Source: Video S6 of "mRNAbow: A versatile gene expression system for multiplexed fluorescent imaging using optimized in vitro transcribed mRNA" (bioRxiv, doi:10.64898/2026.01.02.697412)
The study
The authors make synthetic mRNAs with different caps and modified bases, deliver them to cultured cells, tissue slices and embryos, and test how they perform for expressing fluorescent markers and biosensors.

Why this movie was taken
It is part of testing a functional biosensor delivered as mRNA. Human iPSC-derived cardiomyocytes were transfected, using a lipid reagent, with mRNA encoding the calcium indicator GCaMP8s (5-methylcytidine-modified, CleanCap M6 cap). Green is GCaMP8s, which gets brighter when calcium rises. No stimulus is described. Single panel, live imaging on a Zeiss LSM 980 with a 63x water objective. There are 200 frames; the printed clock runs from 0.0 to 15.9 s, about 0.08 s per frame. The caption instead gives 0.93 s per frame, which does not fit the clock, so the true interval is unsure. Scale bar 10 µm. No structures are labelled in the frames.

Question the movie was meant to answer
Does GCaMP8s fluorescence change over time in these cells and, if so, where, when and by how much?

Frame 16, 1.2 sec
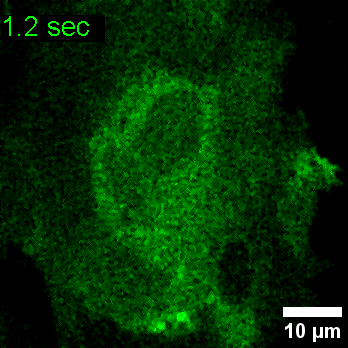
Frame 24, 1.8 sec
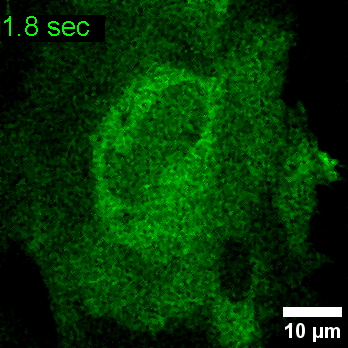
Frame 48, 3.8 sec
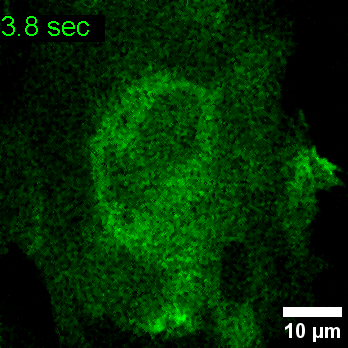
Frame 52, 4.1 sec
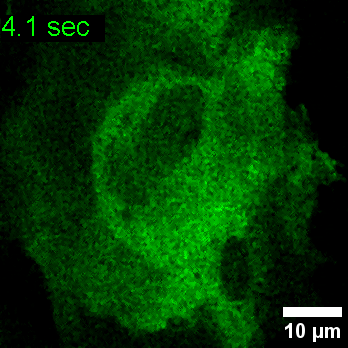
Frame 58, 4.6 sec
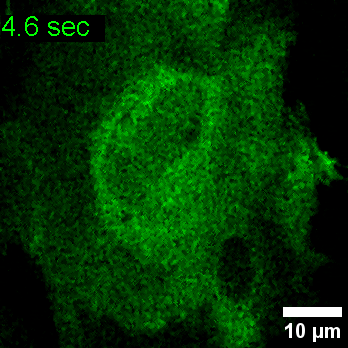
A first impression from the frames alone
A fixed margin patch releases calcium just before most beats. Seen: GCaMP8s foci a few micrometres across light the same margin at about 1.2, 3.8, 6.6, 9.3 and 14.6 s, each within about 0.25 s before a cell-wide transient. The fifth beat shows a focus only in its opening frame. Known: in pacemaker cells, late local releases can depolarize the membrane through the sodium-calcium exchanger. Inference: this may be a subcellular pacing site in an iPSC-derived cardiomyocyte. It could equally be a patch that responds first to early depolarization. Recurrence at one address across beats is the notable part.

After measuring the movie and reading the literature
Heart-cell edge releases calcium before most beats
In one lab-grown human heart cell, two neighbouring spots at the cell edge released calcium nine times, always in the later half of the rest period and shortly before five of six beats, but three releases came long before a beat and one beat arrived on time without a release just before it.

What would decide the pacing question, voltage recording or silencing the patch, cannot be done here. What follows describes one cell and six beats; mechanism is inferred.

Between beats a heart cell refills its calcium store, and release sites that have recovered can open by themselves. This movie shows that at a well-marked address. Nine local brightenings of 41-145% over 5% noise occur in a strip of the lower margin. They resolve into two sites about 4 µm apart, each reused within about a micrometre. Random pixels elsewhere are almost always silent: 394 of 400 show no such event. Isolated events fade by the next frame and hardly reach beyond 6 µm, as local calcium release should.

Timing has two parts. First, the sites are silent early: no event in 66 frames between 4 and 14 frames after a beat, although an added 41% event would have been found every time. The earliest real one comes 17 frames, about 1.3 s, after a beat. Second, five of six beats have an event within the last four frames. That looks striking, but much of it follows from the late-half restriction. Within the late half, clustering gives p = 0.007 at the chosen threshold, 0.12 at a lower one, and 0.08 without the three events that scan order confounds.

The coupling to beats is loose. Three of nine events precede a beat by 8-16 frames and start none; the fifth beat arrives on time with nothing at the patch in its last six frames. The beat rises almost together over a broad lower region. One measurement leans the other way: earlier first events go with shorter intervals (rho 0.9, n = 5, nominal p 0.037), but it is one of three correlations tried and the intervals differ by under one frame.

The simplest account is a hot spot that recovers late and then fires. A bias on firing is possible; obligatory triggering is not supported. Amplitudes are uncertain, since nuclear signal falls 19-31% in beat frames, suggesting per-frame processing.

The authors already say that smaller sparks often preceded the main transients, citing this movie, and plot a whole-cell trace only. Repetitive sparks at one site in these cells were published in 2013, and diastolic releases linked to cycle length are known in sinoatrial cells. What is added is a map of two addresses, their early silence and their loose coupling. No other movie opened can test it. It is a tidy case of a known kind.

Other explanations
1. Subcellular pacing site through sodium-calcium exchange, as main driver (about 12%). For: 5 of 6 beats preceded within 4 frames; the nominal correlation above; the lower cell rises early. Against: 3 of 9 uncoupled events, 1 of 6 beats without an immediate event, and a broad, nearly simultaneous row-corrected onset instead of a ring growing from the patch. The frame time (80 ms) cannot exclude a fast electrical trigger, which would itself look simultaneous.

2. The patch is simply the first to respond to depolarisation. For 3 of 9 events (16, 83, 117) this is open: they sit in the last rows of the frame before the beat, and if scanning runs top to bottom (assumed, not tested) the lower interior is next sampled only about 50 ms later. For 48, 114 and 184 (lead 2-4 frames) slow early depolarisation is not excluded. For 68, 144 and 171 (lead 8-16 frames) it is unlikely. About 13% as the explanation of the whole pattern.

3. Motion or focus change at the edge (under 5%). The thresholded edge lies 2-7 px further out in event frames, which counts for motion, but brightening alone also moves a threshold edge. Events outshine the beat locally and decay with radial spread.

4. Display or per-frame processing (under 3%). Nuclear signal falls 19-31% in beat frames and 2-8% in event frames, and some pixels saturate at 255, so amplitudes are unreliable; a local 100-300% rise at two addresses is not explained. No duplicate frames.

5. Membrane calcium entry, IP3-receptor release, or an overlapping neighbour's process: not excluded, untestable here.

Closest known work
Nearest, opened: PMC3567046. hiPSC cardiomyocyte sparks repeat at the same site, and transients rise first at the cell periphery. Same: cell type, site recurrence. Differs: sparks there are smaller (FWHM 2.3 µm, 31 ms), called stochastic and not associated with transients. Left as new: in one cell, two mapped marginal addresses firing only late in the rest period and imperfectly coupled to beats.

PMC3695077 (opened): rabbit sinoatrial cells, local releases 7.1 µm and 44 ms, about 13 per cycle, larger when later; their mean period predicts cycle length. Same: diastolic timing and a link to the next beat. Differs: cell type, many sites, early events common, voltage recorded in some cells.

PMC13466060 (opened): states that local releases couple the calcium and membrane clocks in hiPSC cardiomyocytes, citing earlier work not opened. No fixed address in the passages read.

PMC10205181 (opened): recurring spark sites a few hundred nm wide in rat ventricular myocytes. PMC10607246 (opened): sparks in hiPSC cardiomyocytes; no pre-beat recurrence in the passages read.

Search results only: PMC5612473, PMC11592670, PMC9332902.

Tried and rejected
One focus per beat: rejected (3 of 9 events and 1 of 6 beats disagree). Noise: rejected by random pixels (394 of 400 empty) and zero negative outliers. Scan order: cannot explain 6 of 9 events, leaves 3 of 9 unresolved. Wave spreading from the patch to the cell: not seen. Hidden early events under the decaying transient: none in 66 frames, with a positive control. Strong clustering just before the beat: weakened, because within the late half it loses significance at the 15% threshold (p 0.12) and without lag-1 events (p 0.08). My first draft said the 13 frames after a beat were unscorable and gave a narrower peak range; both are corrected here. S7 and S8: unsuitable.

